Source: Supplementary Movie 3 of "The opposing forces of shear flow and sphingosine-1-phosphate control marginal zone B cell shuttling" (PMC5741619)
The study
The authors isolate marginal zone B cells (MZBs) from mouse spleen and film them in flow chambers coated with integrin ligands, to test how shear flow, the ligands and the lipid sphingosine-1-phosphate (S1P) affect their adhesion and movement. They compare wild-type cells with cells lacking Arhgef6 (a cytoskeleton regulator), the S1P receptor S1PR3, or both.

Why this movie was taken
It is the S1pr3-/- condition without added S1P, one of a set of eight (four genotypes, with or without S1P). Purified cells settled for 30 min at 37 °C on ICAM-1 (2.5 µg/ml in the matching figure), then medium was pumped through at 3 dyn/cm². Single panel, transmitted-light view, wide-field microscope, ×10 objective. Coloured dots and lines are software tracking overlays marking individual cells and their paths, not fluorescent markers; colours appear only to tell cells apart. Flow assays lasted about 30 min; the frame interval is not stated. No clock, scale bar or flow arrow is visible in the frames shown, so flow direction in the image is uncertain.

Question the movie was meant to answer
How do MZBs lacking S1PR3 move on ICAM-1 under shear flow, in terms of speed, direction and path shape?

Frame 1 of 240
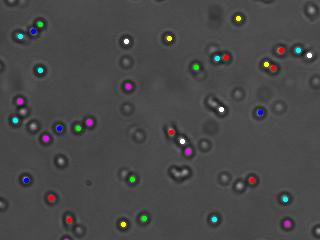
Marginal zone B cells sit where blood spills from the spleen's marginal sinus, so they must hold their place against flow while still being able to crawl between marginal zone and follicle. Their integrin LFA-1 binds ICAM-1, the only ligand coated here. Talin and kindlin couple that bond to actin, so it can both anchor the cell and give it traction. Pull from flow can strengthen such bonds and, in T cells on ICAM-1, can steer crawling upstream. S1P, abundant in blood, normally acts on these cells through S1PR1 and S1PR3. These cells lack S1PR3 and receive no added S1P, so the movie tests their intrinsic response to shear, with S1PR1 presumably still present.

At the start, most cells are compact and round, as expected of lymphocytes that have settled but not strongly polarised. A few are elongated or irregular, which may mean early polarisation, though touching neighbours could look the same. Several lie in pairs or short chains, so contact may affect their first movements. The paler, blurred cells probably lie out of focus and may be loosely held. The tracked cells have no paths yet, so neither firm adhesion nor direction can be judged; staying put or crawling under flow will show which cells are engaged.

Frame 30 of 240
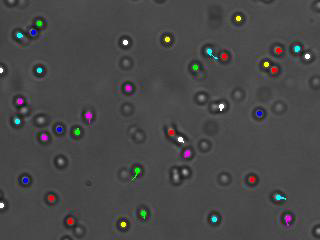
Most of these marginal zone B cells keep their grip, and only a minority begin to crawl. The stationary cells hold position, as expected if LFA-1–ICAM-1 bonds can carry the load. Several tracked cells advance by up to roughly one cell diameter while neighbours stay put, on differing headings, which fits actin-driven crawling better than passive sweeping. The moves are uneven: one cell leaves its neighbour early and then nearly stalls, and another slows after its initial advance, perhaps because adhesion is slow to release. Many movers share one broad component of direction. A suspended cell swept past in frame 29 leaves a straight streak parallel to that component, so the shared component lies along the flow axis; the streak does not show which way flow runs, so this could be upstream or downstream bias.

One untracked cell shifts and then vanishes from beside its neighbour between frames 29 and 30, so it probably detached and was carried off. An elongated body in the central group separates into distinct cells, so it was touching neighbours rather than one polarised cell. Most paler cells have not moved, weakening my suggestion that they are loosely held.

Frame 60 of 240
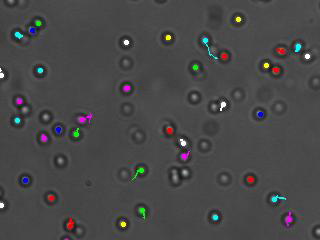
Most of these S1PR3-deficient cells still hold firmly to ICAM-1, and those that move do so in short bursts with turns and reversals rather than by sustained migration. The longest-travelled cell starts again, bends away from its old heading, then nearly stalls. A cell in the left-hand group turns sharply and lengthens along its new course, which suggests a polarised, actin-driven front. One lower-right cell advances and then gives back much of its gain. Such hesitation probably reflects short-lived protrusions or LFA-1 bonds that release slowly, so adhesion outlasts traction.

Two untracked cells creep in roughly opposite directions, and in the central chain one cell moves away from its partner toward the next. Neighbours in one flow field moving differently argues against passive drift. It also weakens the shared direction I noted earlier: shear at this stage seems to be resisted more than followed. No tracked cell is clearly lost, so the ICAM-1 grip survives without S1PR3 or added S1P.

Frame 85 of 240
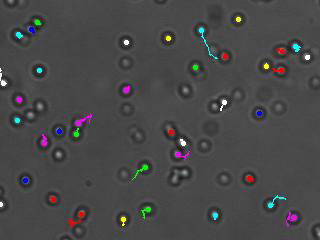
More of these marginal zone B cells have begun to crawl, yet they adopt no common heading, as if each polarises its own actin front instead of taking direction from shear. The longest-travelled cell sets off again on nearly its previous course, so its earlier near-stall was a pause, not a failure of motility. Others turn: one lower-left cell slides past its stationary neighbour, then veers off, while the lower-right crawler continues around a curve. In the left-hand group, two untracked cells move in roughly opposite directions, one leaving a tracked partner that stays put. Contact therefore does not lock these cells together.

Pauses between advances suggest that fronts form and collapse, or that LFA-1–ICAM-1 bonds must release at the rear before the body can follow. Most tracked cells still barely move, so adhesion continues to outweigh traction. Whether losing S1PR3 contributes to this wandering cannot be judged without wild-type cells.

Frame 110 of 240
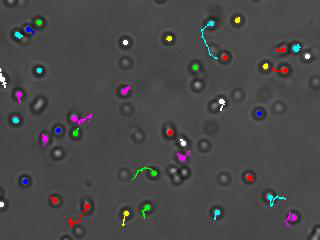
The marginal zone B cells that crawl keep re-aiming their fronts while their grip on ICAM-1 holds. The longest-travelled cell turns sharply onto a new course, and the central crawler bends its path into an arc, gradually reversing one component of its heading. Near the lower right, one cell doubles back from its latest advance. Smooth curves probably mean a persisting actin front that swings sideways, whereas hairpins suggest that one front collapses and another forms.

The lower-left crawler continues away from its old neighbour and now looks elongated, consistent with polarisation. A cell nearby advances early, then stalls. Several displaced cells do share a component of direction, so my earlier "no common heading" was too strong; the central crawler's contrary turn still argues against simple dragging by flow.

Two untracked cells crawl up to neighbours; the resulting elongated body at left is a touching pair, not one stretched cell. No tracked cell detaches, and most barely move.

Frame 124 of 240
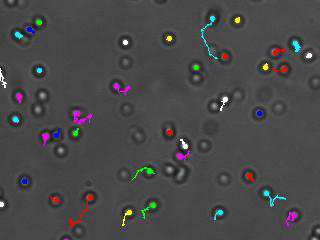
The S1PR3-deficient cells go on exploring locally: fronts form, advance the body by less than a cell diameter, then stall or turn back, while LFA-1–ICAM-1 bonds keep holding. The central crawler ends its arc and slowly backs along its own path, so the swinging front I inferred probably did not persist. The longest-travelled cell makes only a small further advance. In contrast, the lower-left crawler keeps nearly the same course, and a previously wandering cell left of centre makes a fresh sideways move.

Contacts form and break as cells move independently. The elongated body at left separates into two cells, confirming a touching pair. An upper-right cell leaves its partner, while a left-group cell shifts against its neighbour and an untracked cell creeps toward a stationary one, mostly late in the interval. These contacts therefore look loose, without lasting cohesion.

Several lower cells inch along similar headings, so a weak shared bias remains possible, but others move across or against it. No tracked cell detaches.

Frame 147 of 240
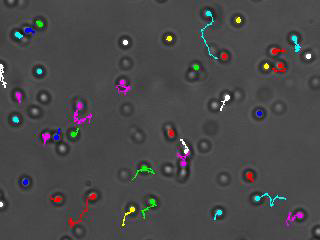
The motile marginal zone B cells still alternate between advance and reversal, covering ground without a settled direction, while LFA-1–ICAM-1 adhesion keeps holding. The longest-travelled cell curves onto yet another course, and the lower-right crawler pushes on by nearly a cell diameter. Its neighbour reverses across its own track, and the central crawler keeps backing up. The wanderer left of centre loops back onto its earlier path, so its displacement stays small despite repeated movement. Actin fronts are probably reforming on different sides of the cell faster than any one can carry it far.

In the central chain, one cell leaves its partner for the untracked cell beyond, and the partner then edges after it. An untracked cell also shifts around its stationary tracked neighbour, consistent with loose contacts.

Several upper and left-hand cells share a component of direction, but the chain moves roughly the opposite way. Another suspended cell streaks past in frame 134 parallel to that component, so the bias runs along the flow axis, but it is only partial and the streak does not show whether it points upstream. No tracked cell clearly detaches.

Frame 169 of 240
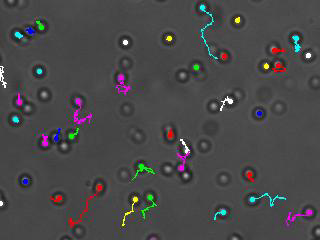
Shared direction becomes clearer here among the motile marginal zone B cells: the longest-travelled cell, the lower-left crawler, an adjacent lower pair and the wanderer left of centre all advance with one common component of heading. A tracked cell at the field's left edge crawls out of view the same way. A suspended cell sweeping past in frame 151 again leaves a streak parallel to this heading, so it lies along the flow axis. ICAM-1 supports upstream crawling in T cells [PMC6527389] and in marginal zone B cells [PMC10651737], so these cells are probably heading upstream without S1PR3, although the streak does not show the direction of flow.

The bias is not a rule. The two lower-right crawlers head almost opposite ways, one surging early and then stalling, while the central-chain cell and two left-hand cells move against the common component. Those left-hand cells retrace earlier ground, so front reversal continues.

An untracked left-hand cell and one of these tracked cells draw together, closing a gap of about two cell diameters until they touch; the tracked cell turns back before contact, so touch did not trigger its reversal. Another untracked cell slips free of its tracked partner. Most cells remain anchored, and no tracked cell detaches.

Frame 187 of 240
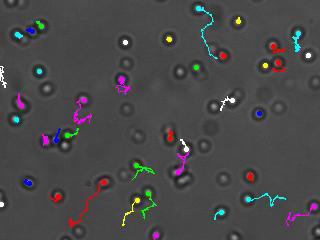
The polarised marginal zone B cells keep steering, and the shared component of heading persists only in part. The lower-left crawler first follows it, then swings sideways and lengthens, while the farthest lower-right cell turns partly onto it. A bottom-edge cell, two upper-right cells and two untracked cells also move that way. Others go sideways in opposite senses, and the longest-travelled cell gains little. This fits a weak directional bias, perhaps from shear, over actin fronts that each cell keeps re-aiming.

In the central chain, an untracked cell crawls up to its tracked neighbour while the compact body beside them opens into a rod with two bright centres. Two separate round cells touched at this spot near frame 110, so the rod is probably that pair coming out of overlap, not one polarised cell. The tracked position then jumps toward the newcomer, so that step is probably a tracking swap. Likewise, an untracked left-hand cell presses against its tracked partner, and the late shift probably reflects the merged outline.

Most cells remain anchored and no tracked cell clearly detaches, so LFA-1–ICAM-1 grip still holds.

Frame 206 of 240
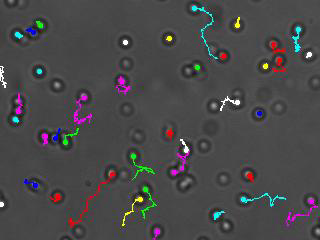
The lower field's motile marginal zone B cells keep the shared component of heading while differing sideways, which fits a weak bias, perhaps from shear, over self-steered actin fronts. The lower-left crawler advances again, and both central-lower crawlers, the farthest lower-right cell and, probably, an untracked bottom-edge cell make headway along it. A broad blurred streak crosses the whole field in frame 192, parallel to that component, as something carried higher in the stream would. An upper-right cell moves the opposite way along the same axis, so the crawlers are not all following one cue.

One long-anchored lower-left cell shifts sideways early and then stays stretched with little net progress. It has probably polarised without releasing its LFA-1–ICAM-1 bonds fast enough to travel, showing that anchored cells can still become active.

Crowding misleads the tracks here. In the central chain the marker now rides on the newcomer, which edges away from the chain, while the rod keeps its two bright centres, as a touching pair would. In the left-hand group, two untracked cells close on tracked partners; each marker then steps onto the newcomer while the original cell stays behind, so neither step is real migration of the tracked cell. Another untracked cell crawls up to a neighbour. No tracked cell detaches.

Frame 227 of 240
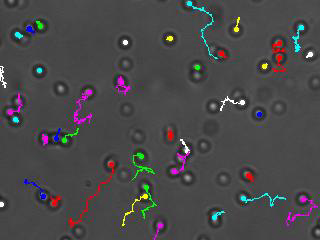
Adhesion lets go in two ways here: one cell frees itself to crawl, and another is lost to the flow. The stretched lower-left cell finally breaks away, crawls to its neighbour mostly in the first half of the interval, and becomes compact. This fits my inference that LFA-1–ICAM-1 release at its rear had been limiting. The rod below the central chain resolves into two round cells at frame 213, confirming a touching pair, and one of them is gone by frame 215. It vanishes between consecutive frames, far too fast for crawling, so it probably detached and was swept away while its partner held.

The wanderer left of centre lengthens before its tracked position moves onto the leading side, as expected if actin extends a front and myosin then pulls up the body. The lower-left crawler, wanderer, central-lower crawlers and uppermost cell keep the shared heading component; the released cell and one upper-right cell oppose it, so any shear bias remains weak.

Contacts are still being rearranged: one untracked cell swings around its stationary tracked partner, another presses against a lower cell, and the newcomer in the left-hand group, which now carries its neighbour's marker, slips sideways from between two cells. No tracked cell clearly detaches.

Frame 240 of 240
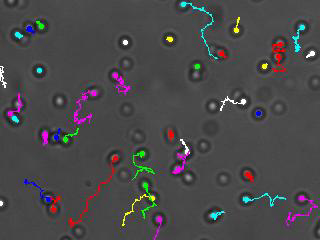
At the end of the run, the motile marginal zone B cells still steer individually while LFA-1–ICAM-1 adhesion holds nearly all the others in place. The lower-left crawler and a bottom-edge cell keep the shared heading component, and the upper-central wanderer, which had gained almost nothing since about frame 170, joins it obliquely in a mid-interval burst. By contrast, an untracked left-central cell crawls steadily almost the opposite way for nearly a cell diameter. The wanderer left of centre swings sideways, as does one central-lower crawler as it slides off its neighbour; the uppermost cell also moves sideways, in the opposite sense. Any shear bias therefore remains weak.

The recently released lower-left cell presses into its neighbour, which shifts away, either pushed or by repolarising. The newcomer that now carries the central-chain marker edges back toward the chain.

Overall, these S1PR3-deficient cells keep adhesion and motility without added S1P, mostly along winding, stop-start paths. The study's wild-type film shows similar winding and pausing, so wandering in itself does not come from S1PR3 loss. The shared component lies along the flow axis, and the film's legend calls this migration up the flow, so the skew is probably upstream.

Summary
Marginal zone B cells must resist blood flow while still being able to crawl. LFA-1 bound to ICAM-1 can anchor the cell and carry actin-driven traction, so movement depends on balancing grip and release. These mechanisms are inferred, because the movie shows only cell outlines and tracks. Times are frame numbers because no clock is given.

At frame 1 most S1PR3-deficient cells were compact. By frame 30 a minority crawled, and one untracked cell probably detached. Through frame 147 the movers alternated bursts, stalls, turns and reversals, while many neighbours stayed anchored. From frames 169 to 206 several movers shared a component of heading. By frame 227 a long-anchored cell had stretched, released and crawled. A second untracked cell was lost at frame 215, when a rod that I had first read as one polarised cell came apart as a touching pair.

Final tracks make me revise "weak bias": most of the farthest movers ended displaced toward the same side, despite winding paths. One track at the left edge stopped after about frame 150 because its cell crawled out of view, in the shared direction. Where cells crowded together, three markers passed to a neighbour, so those late steps are not migration.

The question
Partly answered. Path shape is clear: frames 85, 147, 187 and 240 show stop-start, winding movement, with a few cells travelling far and many barely moving. The two farthest cells kept about three quarters of their path as net displacement; the wanderers kept far less. Direction is mostly answered. Of 11 tracked cells that ended more than two cell diameters away (swapped tracks excluded), eight went toward the same side, two mostly sideways and one the opposite way. Suspended cells streak past parallel to that heading (frames 29, 97, 121, 134 and 151), so it lies along the flow axis. The frames do not show which way the flow runs, but the movie's legend calls this migration up the flow, and these cells are known to crawl upstream on ICAM-1 [PMC10651737]. Speed is relative only. The two farthest cells ended roughly six and seven to eight cell diameters from their starts; if the movie spans 30 minutes and cells are about 8 µm wide, net speed is about 1.5–2 µm/min.

The wild-type film looks similar. In 30-frame steps with clear movement, 42% of steps here lay within 45° of the shared heading and 16% within 45° of the opposite one, against 40% and 10% in wild type. The moderate loss of straightness named in the legend cannot be settled from one film of each.

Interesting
Anchored cells can switch on late. The lower-left cell hardly moved through frame 187, yet had travelled to its neighbour by frame 240. Slow rear release of LFA-1 or delayed polarisation could explain this. The switch is clear; its cause is a guess. Imaging actin and active LFA-1, or inhibiting myosin, would test it.

Several paler cells never move between frames 1 and 240, and the wild-type film has some too. They could be non-viable, very firmly attached, contaminants, or at another focal height. Their immobility is clear, their identity unknown. Refocusing, a viability dye and CD21/CD23 staining would separate these possibilities.

Cells part from neighbours easily but also stop beside new ones, as the released cell does by frame 240. Both cells lost to flow had been touching a neighbour when they vanished. Contact might trap cells, redirect their fronts or weaken their grip. I have low confidence, because two losses are few and crowding alone produces encounters. Varying cell density and comparing contact times and losses with simulated random encounters would test this.

